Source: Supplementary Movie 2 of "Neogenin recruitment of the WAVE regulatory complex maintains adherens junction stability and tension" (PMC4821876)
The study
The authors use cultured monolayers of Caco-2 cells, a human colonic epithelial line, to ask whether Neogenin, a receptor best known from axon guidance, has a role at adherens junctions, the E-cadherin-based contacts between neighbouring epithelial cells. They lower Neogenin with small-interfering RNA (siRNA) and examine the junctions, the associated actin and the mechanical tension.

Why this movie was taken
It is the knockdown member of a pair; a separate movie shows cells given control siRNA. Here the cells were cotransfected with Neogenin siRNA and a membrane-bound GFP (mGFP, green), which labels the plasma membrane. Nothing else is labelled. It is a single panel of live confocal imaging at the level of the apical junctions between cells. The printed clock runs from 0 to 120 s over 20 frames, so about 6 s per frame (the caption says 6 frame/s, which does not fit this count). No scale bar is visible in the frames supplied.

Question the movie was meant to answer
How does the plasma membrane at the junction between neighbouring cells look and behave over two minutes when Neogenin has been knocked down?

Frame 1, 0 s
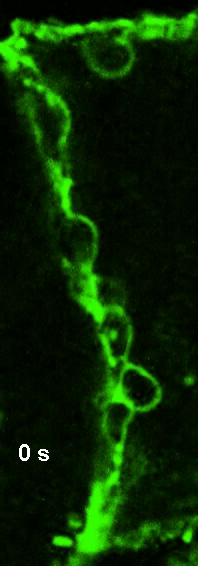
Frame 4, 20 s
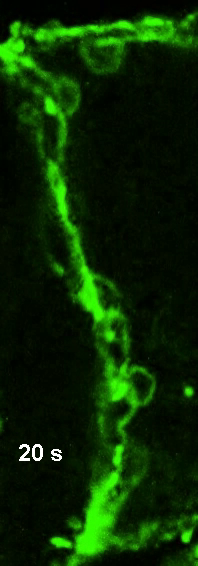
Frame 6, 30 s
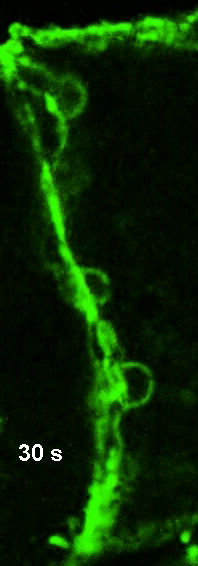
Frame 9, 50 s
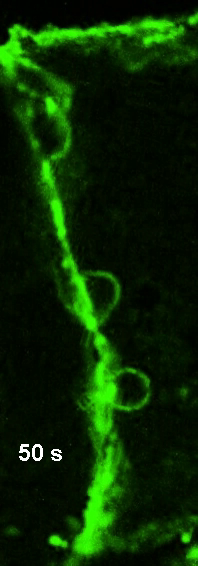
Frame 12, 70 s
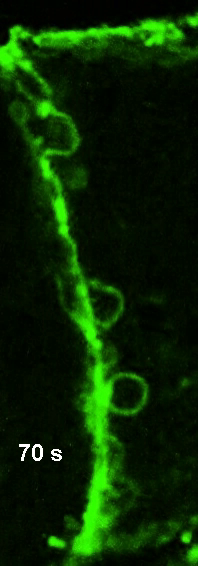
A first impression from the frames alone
Some bulges grow slowly and collapse fast, the reverse of classic bleb timing. Seen: the mid-contact loop enlarges from a hazy dome at about 20 s to its largest size at 60-70 s, then almost disappears by 90 s. The upper pocket swells with a smooth rim until 80 s and crumples within one 10 s step. The broad upper-middle bulge goes from full size to a nearly straight line between 10 and 20 s. Established: classic blebs expand in roughly 10-30 s and are drawn back over 1-2 min. Inference: total lifetime fits a bleb, as the notes say, but the asymmetry does not. Slow filling followed by sudden discharge would fit a fluid pocket between the two membranes that leaks or is squeezed empty, or a bulge resisted by the neighbouring cell. This weakens the notes' preferred bleb reading.

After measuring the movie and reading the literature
Junction bulges vary; reversed bleb timing not established
When Neogenin is depleted, membrane bulges at one contact between gut cells shrink faster than they grew in two of the three cases where both phases were filmed, but with 10-second sampling, missing images and a single focal plane this cannot tell fluid pockets from ordinary blebs.

The tests that would decide this (extracellular dye, two-colour membranes, fast z-stacks, actin and membrane together) do not exist for this movie. What follows is about one contact.

Round bulges along the contact are real. A ring detector finds one in mid-contact in 13 of 13 different images of the knockdown and 0 of 11 in the control, although the control has rings at its vertices in 5 of 11.

Timing is limited. The movie has 13 different images, 10 s apart by the clock. Fig. 3a contains an image the movie omits, between clock 20 and 30 s, where correlation falls to 0.67. This lengthens the early growth and so helps the first reader. Fig. 3a's later labels suggest a second omission between 80 and 100 s, which would lengthen the losses; that is inferred.

Three bulges have a gain and a loss on record. The mid loop grows over 30-50 s and is lost in 20-30 s; two independent measures agree on its course. The upper pocket halves by 20 s, refills by 60 s, holds, then drops 50-70% by contour in one step, but only 38% when a second, left lumen is included; that lumen is larger at 100 s, so the pocket may shift as well as empty. The vertex bulge reaches 70% of its maximum within one step and shrinks over the next 20-30 s. So faster loss than gain holds in 2 of 3. The third named example, the broad bulge, is already full-sized in the first image and shows no growth at all.

This does not identify the bulges. Simultaneous changes at 20 s and at 80-90 s may reflect focus or cell movement, though sharpness is flat. A bright line along the base of the mid loop fits a pocket between membranes, but saturation or projection would also give it. In the LifeAct knockdown movie one round structure gains an actin rim, fills and shrinks over more than 80 s, like a retracting bleb (PMC4632591). It is one event, its fast expansion was not seen, and actin is not membrane.

The source paper already reports rapid extrusion and collapse and arrows the mid loop's rise and fall, without rates. Hydraulic blisters that collapse are known in model membranes (PMC10656516).

Conclusion: faster loss in 2 of 3 bulges is seen at 10 s resolution; a reversed bleb timing as a class is not established, and whether any bulge is a fluid pocket cannot be told from this movie.

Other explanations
1. Fluid pocket between the two membranes that empties or redistributes (about 25%). For: 2 of 3 faster losses; upper pocket's left lumen persists and enlarges as the right lobe collapses; bright line persists along the base of the mid loop (peak 221-244 at 50-70 s, 211-244 just above); authors describe membranes losing adhesion. Against or equivocal: near-saturation and an out-of-plane neck give the same base line; no dye; tight junctions intact seal the apical side but do not exclude pockets below.
2. Bulges leaving the optical section or focus change as main cause (about 15%). For: concerted minimum at 20 s and losses at 80-90 s; hazy rims of the mid loop before and after; spot 231 to 51 then 239, basal contact 56 to 37. Against: sharpness flat at 2.5-2.7; upper pocket crumples rather than blurs; persistent loop does not shrink at 90 s.
3. Resistance by the neighbouring cell slows growth (about 5%). Untested; would not explain the fast-appearing bulges.
4. Measurement noise: excluded for the mid loop, whose course repeats with a second method. Not excluded for the size of the upper-pocket drop (38-70% by method) or for the vertex bulge, whose lumen values (252, 1062, 247) are unstable.

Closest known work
PMC4821876 (source, opened): same bulges, rapid extrusion and collapse, no rate comparison. PMC4632591 (opened): 10-30 s expansion, cortex reforms, 1-2 min retraction, for free blebs; differs in that ours are at a cell contact. PMC10656516 (opened, passages): hydraulic blisters between adhered membranes that fuse or collapse, in lipid vesicles under osmotic shock; closest to the pocket reading. PMC8445475 (abstract only): coarsening theory of micrometre lumens. PMC6056535 (abstract only): abLIM1 organises the cortex against blebbing, not at junctions. Inverse blebs in mouse embryo contacts are recalled from memory; two searches did not retrieve them, so untested. Left as new: only the 2-of-3 faster loss at this contact, unreplicated.

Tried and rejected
My first draft called the mid loop near symmetric and the asymmetry an artefact of missing images; withdrawn, because the certain missing image lengthens the rise. It also took the LifeAct bulge as showing ordinary bleb timing; narrowed, because re-measurement in a wider window (the a check window clipped its top) supports slow loss but not fast expansion. The 120-level area in a check is contaminated by a neighbour at 161-182 s. Discarded: traces of top-edge bulge, mid loop at 20 s, small loop at 80 s; top-edge row threshold; lumen values of 902 and 1118 for the upper left pocket at 110-120 s, probably merged with its neighbour. The background's 6 s per image is not supported. Figure matching was by eye. Ring detector has false hits at edges and vertices.

